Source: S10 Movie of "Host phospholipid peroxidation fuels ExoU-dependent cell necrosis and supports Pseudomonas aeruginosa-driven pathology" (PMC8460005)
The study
The authors examine how ExoU, a phospholipase that the bacterium Pseudomonas aeruginosa injects into host cells, affects those cells, and whether host lipid peroxidation plays a part. They use cultured cells, mice and human bronchial organoids.

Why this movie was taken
It is one of a set of six comparing uninfected organoids and organoids microinjected with exoU-expressing or exoU-deficient bacteria, each with or without ferrostatin-1, an inhibitor of lipid peroxidation. Here the bacteria express exoU (strain PP34) and ferrostatin-1 (40 µM) is present, given 1 h before infection and kept throughout. The organoids come from normal human lung tissue next to tumours and sit in a gel matrix. Single panel: transmitted light overlaid with propidium iodide (orange-red), which enters cells whose plasma membrane is permeabilised. Phenol red was added to the injected suspension to show successful injection. 10x objective, one image every 15 min; the printed clock runs from 0 to 690, consistent with minutes. Scale bar 275 µm. No treatment label is printed; identification rests on the caption and file order.

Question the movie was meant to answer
What happens to the organoid's shape, size and propidium iodide signal over time under this condition?

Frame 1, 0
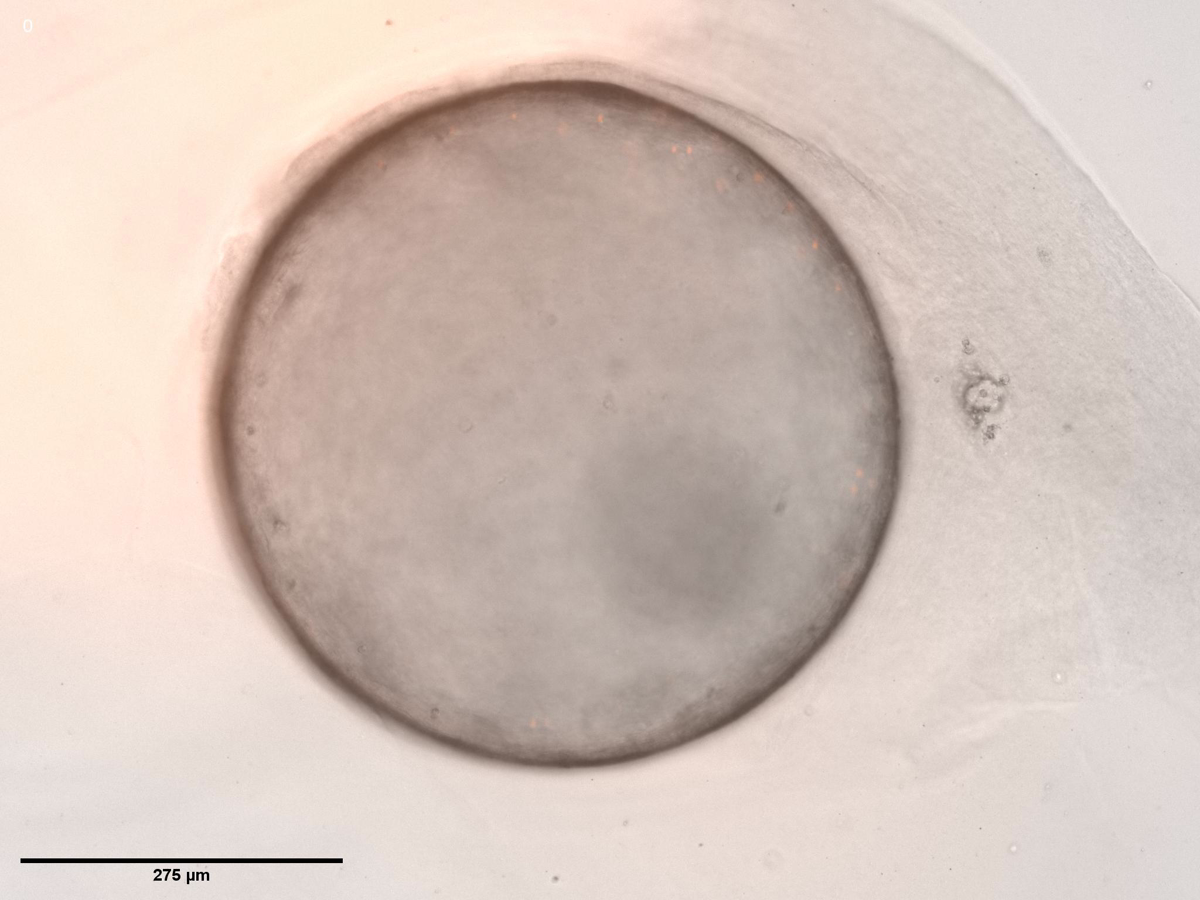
The bronchial organoid is a closed, fluid-filled cyst, lined by a thin airway epithelium that normally includes basal, secretory and ciliated cells, with their apical faces typically toward the lumen. In such cysts, tight junctions seal the wall and ion transport draws water inward, so a round, inflated shape depends on living cells and an intact barrier. Injected Pseudomonas should meet the epithelium from the luminal side. From other work, its type III secretion needle delivers ExoU into host cells, where host cofactors, including ubiquitin, activate it to cleave membrane phospholipids (PMC4111512). The experiment asks whether peroxidation of host lipids contributes to the damage, since ferrostatin-1 traps the lipid radicals that propagate it.

At this point the barrier appears intact: the organoid is nearly circular, about 580–590 µm across, with a smooth, continuous wall that suggests a pressurised lumen. Propidium iodide marks only scattered points, mostly along one arc of the wall, so few cells are permeabilised; these may be ordinary turnover or early injury, including from injection. The broad warm tint in the surrounding gel is diffuse background rather than dead cells. A large blurred shadow overlaps the cyst out of focus; it could be mucus or shed material in the lumen, or a structure above or below it. Bacteria cannot be resolved, so infection itself is not visible.

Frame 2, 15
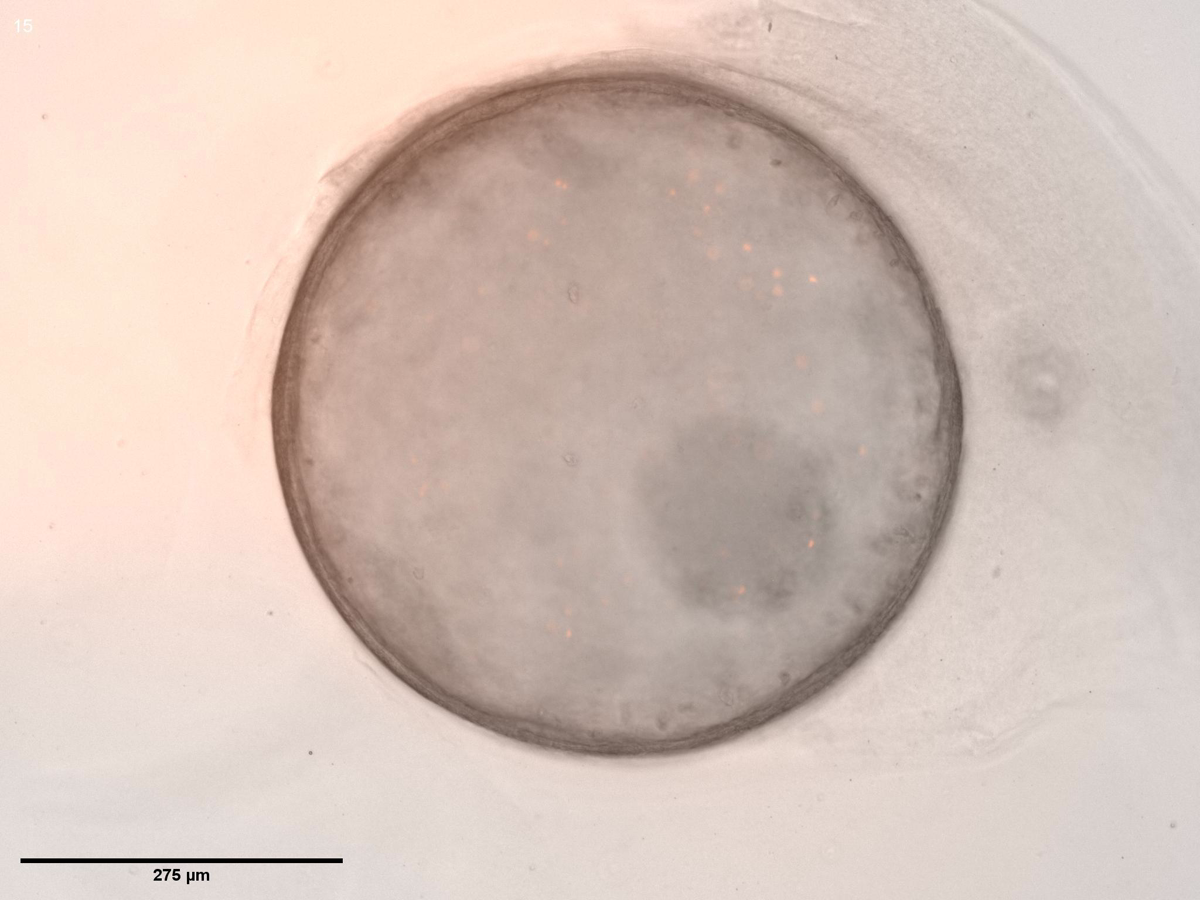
The epithelium still holds its seal and lumen volume: the organoid stays round and about 580 to 590 µm across, so neither swelling nor leakage is evident over these 15 minutes. Its sideways displacement is shared by the debris outside it, so the gel or stage moved rather than the organoid.

Propidium iodide still marks only scattered cells, with no spreading patch of permeabilised epithelium. More points now lie inward from the rim, but a focal change, which also sharpens the wall's layered edge and blurs the external debris, probably brings other parts of the curved wall into view. A small rise in cell death cannot be excluded, and neither can rotation of the cyst.

The absence of widespread damage does not yet show protection by ferrostatin-1. Type III delivery of ExoU and membrane breakdown take time, so this could simply be an early stage. The shadow overlapping the cyst is now a more defined, rounded body, roughly 150–175 µm across and unstained.

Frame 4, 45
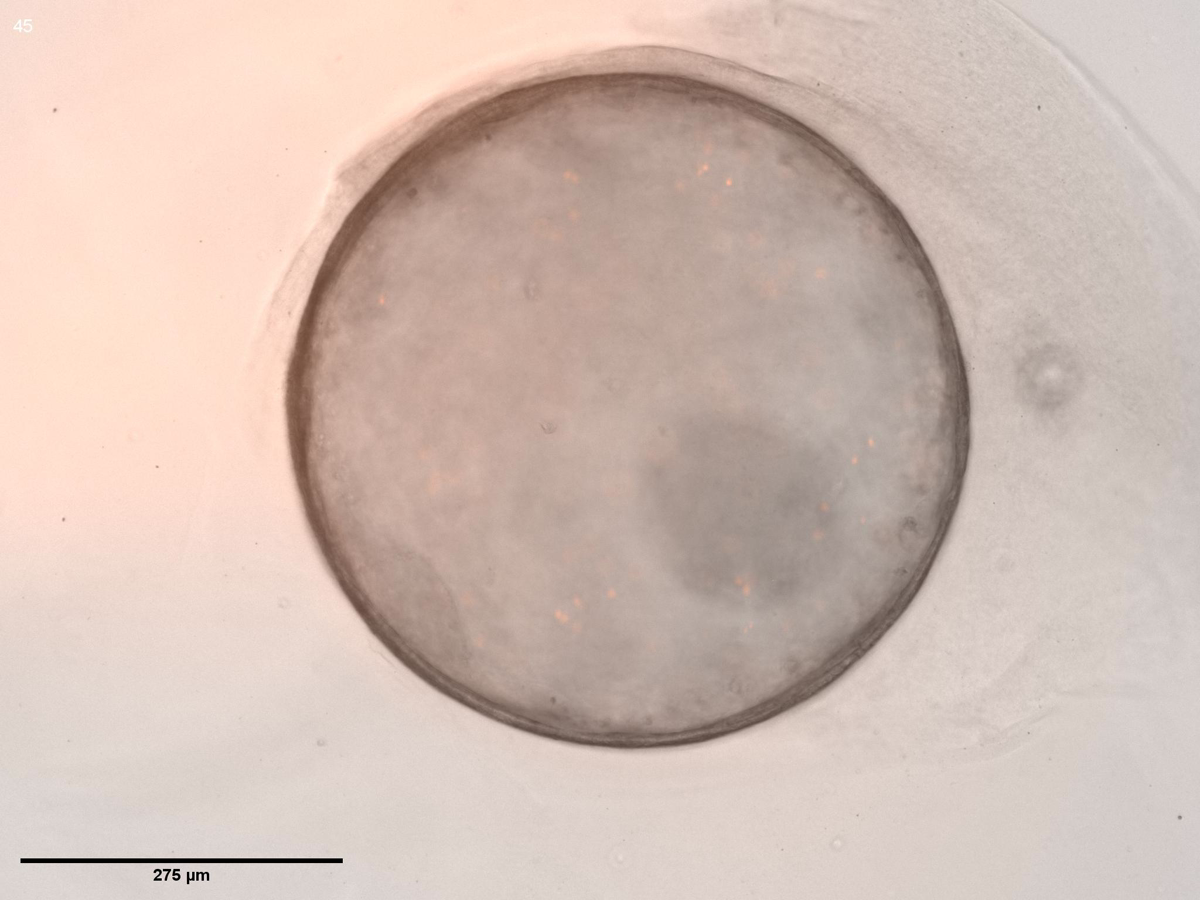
The epithelium is still sealed around its fluid, and neither propidium iodide nor shape shows a spreading breakdown. The cyst stays round, and its diameter falls by only about 1% (now roughly 575 to 580 µm). That could be slight fluid loss or relaxation of the wall, but refocusing could produce it too.

Propidium iodide still marks only scattered cells. A small group near the lower wall is more distinct by clock 30, while part of the earlier upper group fades from view. Little changes from then to 45, so this looks more like a different plane of the curved wall than a wave of killing, although a few new permeabilised cells are possible. These points hold their places from 30 to 45, which argues against rotation then, while two small unstained bodies shift relative to them, probably luminal debris.

ExoU delivery may not yet have reached damaging levels, or ferrostatin-1 may be limiting injury; this movie alone cannot distinguish these.

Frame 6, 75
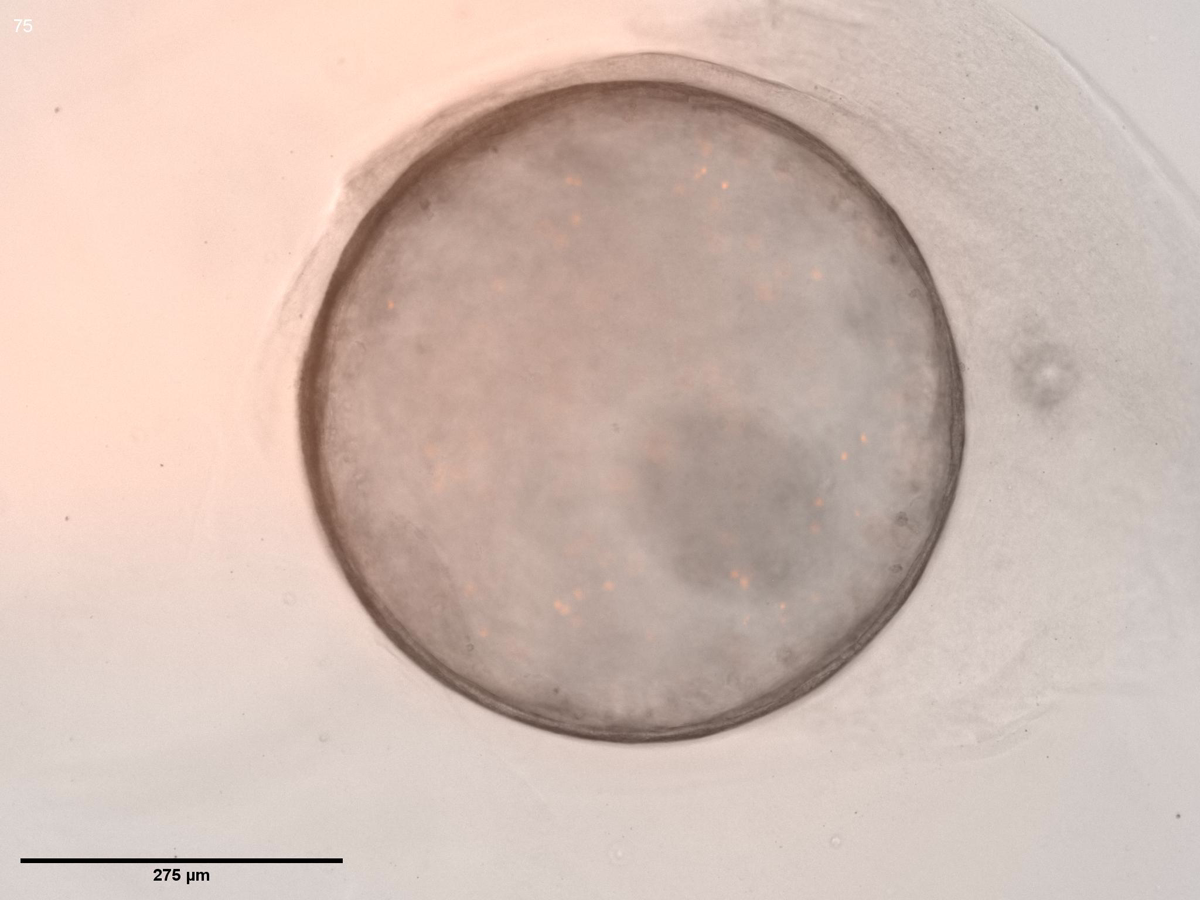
The organoid is now slowly losing volume while its epithelium remains round and continuous. Its diameter falls from about 575–580 to 565 µm, spread over both 15-minute steps; for a roughly spherical cyst, that means about 6–7% less volume. The same permeabilised cells on opposite sides move toward the centre, and nearby gel debris is drawn slightly inward, so the wall is really shrinking. This makes the small decrease noted at clock 45 less likely to be only refocusing.

Propidium iodide still marks mostly the same scattered cells, with one or two faint additions that could reflect focus. Shrinkage therefore comes before any widespread membrane permeabilisation. Probably the wall recoils as luminal fluid escapes through loosened junctions or the injection track, or as ion-driven secretion weakens; active contraction could also contribute. ExoU or other bacterial factors might be responsible, but this movie cannot separate them from the effects of injection. The unstained bodies drift or leave focus independently of the wall, consistent with loose luminal material.

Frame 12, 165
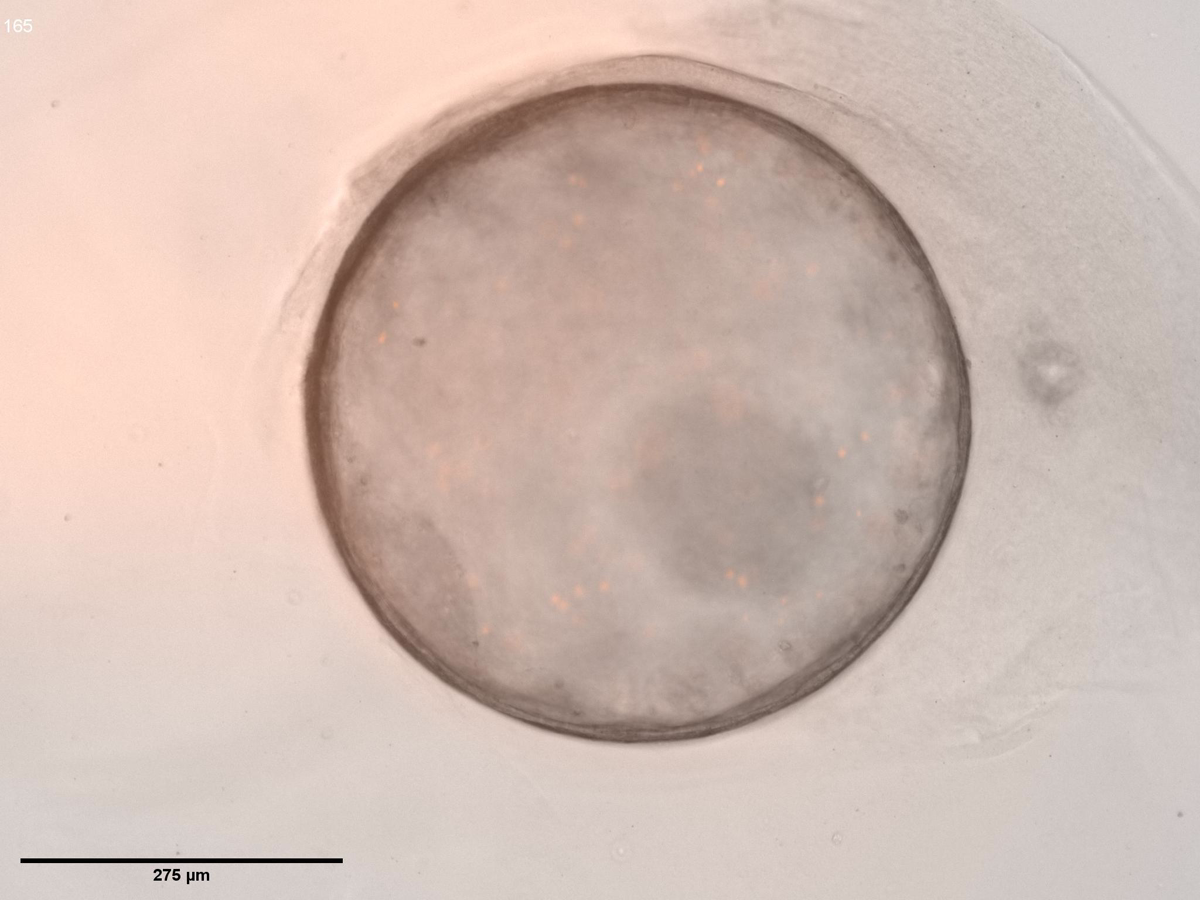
The epithelium switches from losing fluid to regaining it. The diameter falls further, to about 555–560 µm at clock 105–120, another 4% or so of the volume, then climbs at a gradually increasing rate to about 565 µm by 165, the size it had at 75. Tracked permeabilised cells draw together by about 1.5% and then spread apart by about 1%, so the wall itself shrinks and stretches again. Such a smooth turn makes a progressive leak or steadily failing secretion less likely. Probably the injection track or junctions resealed, or ion-driven fluid entry came to exceed outflow, which would require mostly living cells.

Propidium iodide still marks largely the same scattered cells. One bright point appears beside the wall at 165, probably a newly permeabilised cell, though focus could have revealed it; no neighbouring patch follows. A small unstained body appears by clock 90 and then stays put, perhaps luminal debris that has settled on the wall.

The barrier's recovery fits protection by ferrostatin-1, but slow or weak ExoU delivery would look the same.

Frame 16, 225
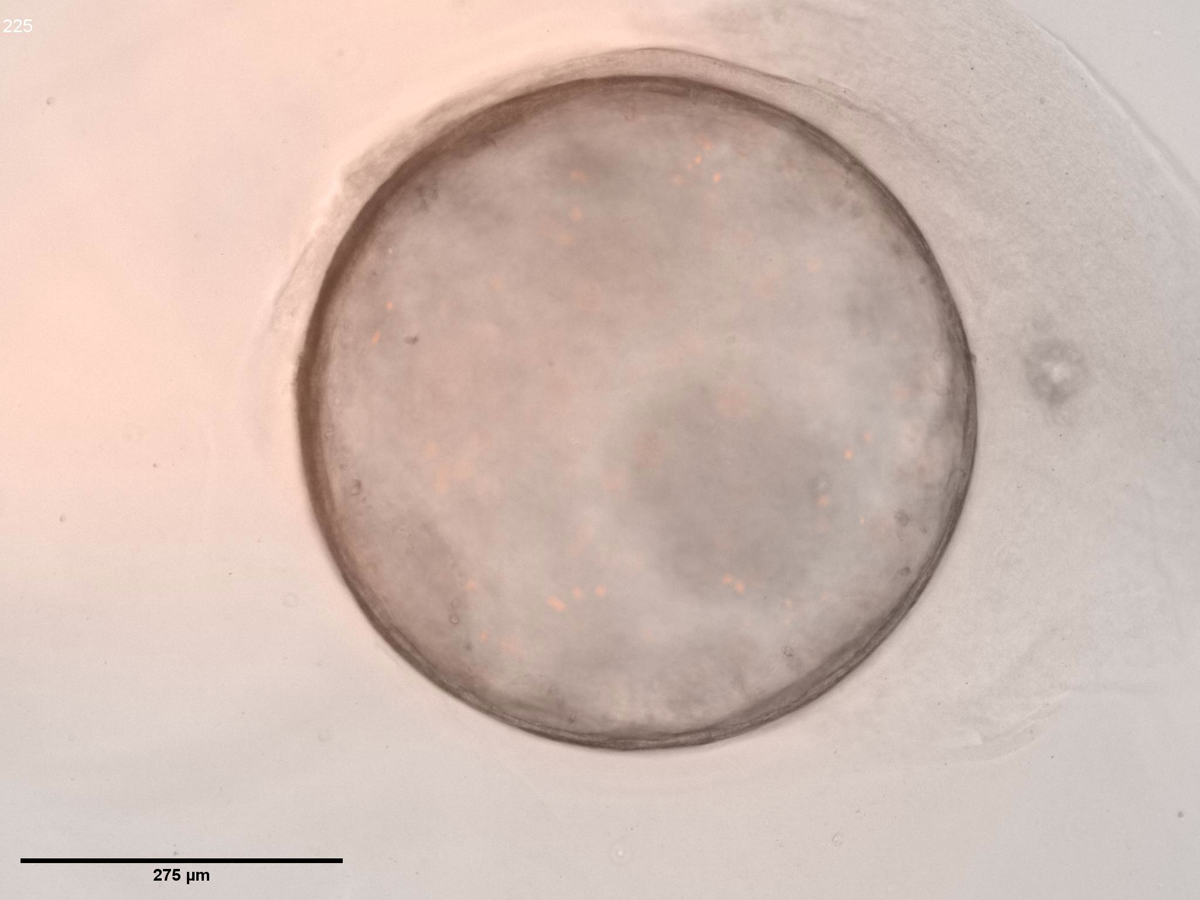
The organoid keeps refilling: its epithelium takes in more fluid than it loses, and the cyst re-expands from about 565 to 580 µm, close to its starting diameter. The swelling is steady, at about 3 µm per 15 minutes, and implies roughly 7% more volume. Permeabilised cells on opposite sides move apart by a similar 2–3%, and debris in the gel on either side is pushed outward, so the wall is truly stretching.

Ion transport, perhaps chloride secretion through CFTR as in other airway organoids, probably draws the water in; solutes released in the lumen could add an osmotic pull. Either way, the wall must be sealed well enough to retain fluid, so the earlier loss was reversible.

Propidium iodide still marks essentially the same scattered cells, with no spreading patch. Continued barrier function fits ferrostatin-1 protection, but weak or delayed ExoU delivery remains possible.

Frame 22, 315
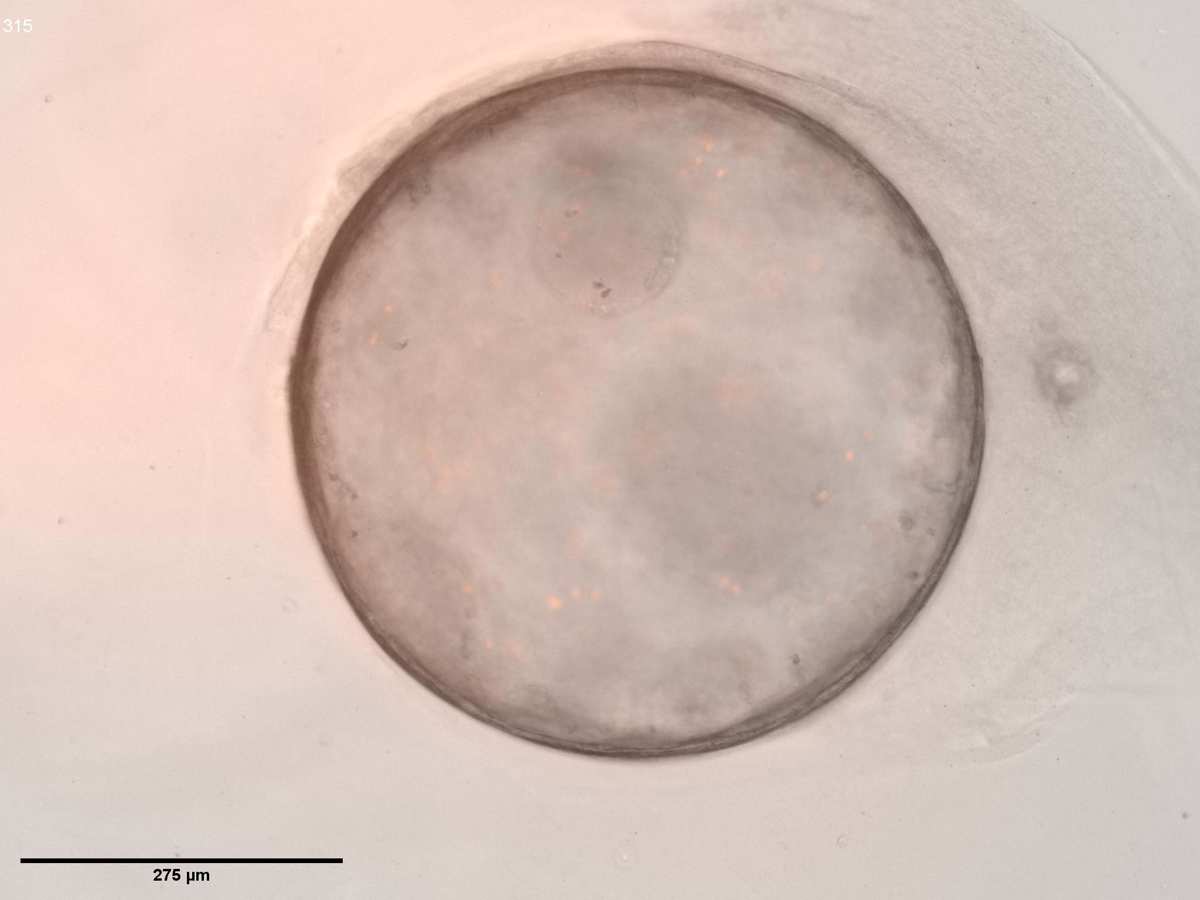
The epithelium is still pumping in, or osmotically drawing in, more fluid than it loses. The organoid grows gradually from about 580 to 590 µm across, roughly 6% more volume and slightly beyond its starting size. Debris in the gel is pushed outward on both sides, so the wall is truly expanding. This goes past simple recovery of the earlier loss, and it requires a wall tight enough to hold pressure.

Propidium iodide still marks the same scattered cells, so the stretched epithelium shows no spreading permeabilisation five hours in. That fits protection by ferrostatin-1, though weak ExoU delivery is not excluded.

A second rounded body, about 130 µm across and separate from the larger shadow present since the start, emerges from its own blur and gains a distinct edge carrying small dark particles by 315. The dyed cells stay similarly focused, so it probably moved or enlarged; luminal mucus is one candidate, a neighbouring cyst-like structure another. It takes up little propidium iodide, arguing against a mass of dead cells. Specks shifting along the wall are probably loose debris.

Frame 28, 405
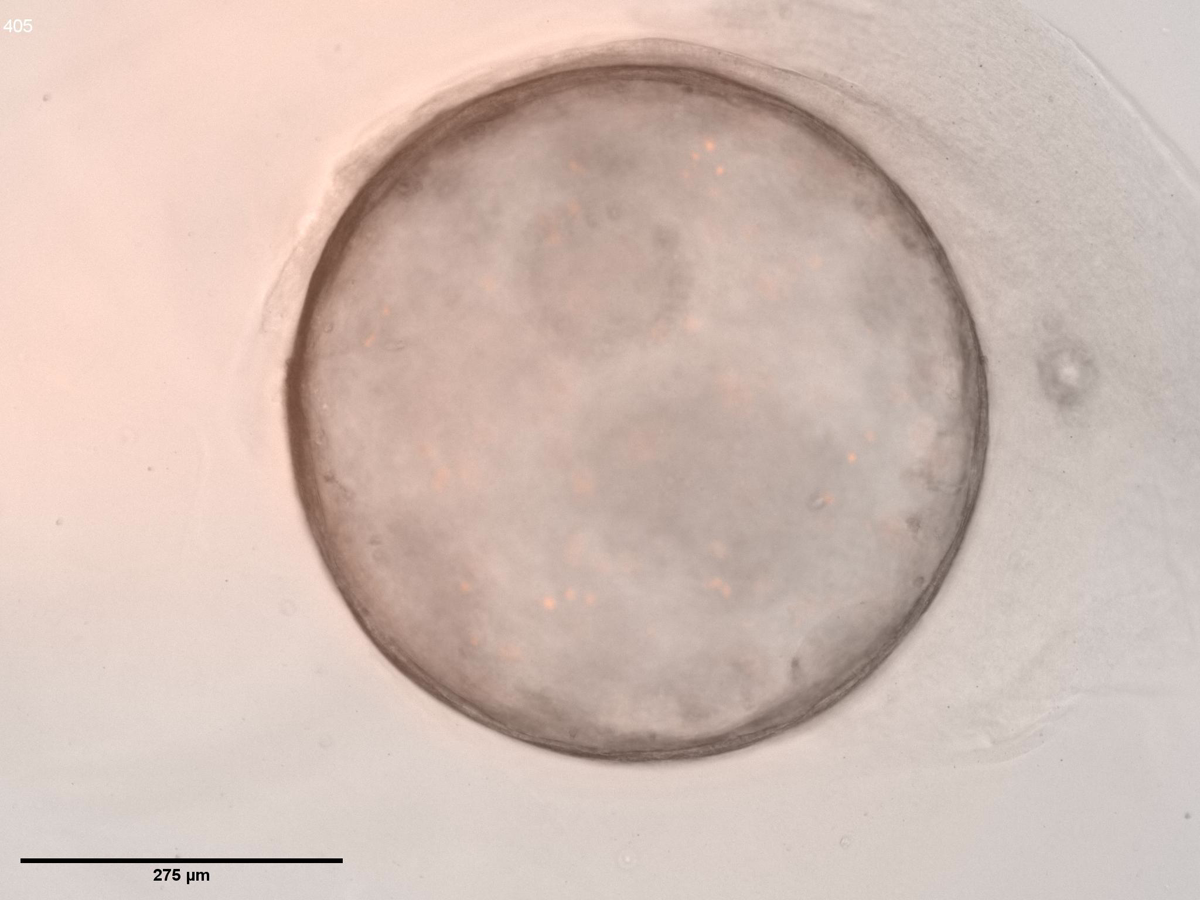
The epithelium is still holding pressure and slowly gaining fluid. The organoid widens steadily from about 590 to 597 µm, roughly 3–4% more volume. Permeabilised cells on opposite sides move about 1% apart and gel debris shifts slightly outward, so the growth is small but real. The gain is smaller than in the previous interval, perhaps because the stretched wall and gel push back, or because secretion is easing.

Propidium iodide still marks largely the same cells; one or two faint extra points could reflect focus. Nearly seven hours in, there is no spreading permeabilisation. That fits ferrostatin-1 protection, but the movie does not show whether ExoU was delivered.

The rounded body sharpens until about clock 345–360, then blurs by 405, while the dyed cells stay similarly focused. It probably drifts through the focal plane, and the particles on its rim rearrange. This favours a loose luminal globule, possibly mucus carrying shed cells or debris, over an anchored neighbouring cyst, though its composition remains unknown.

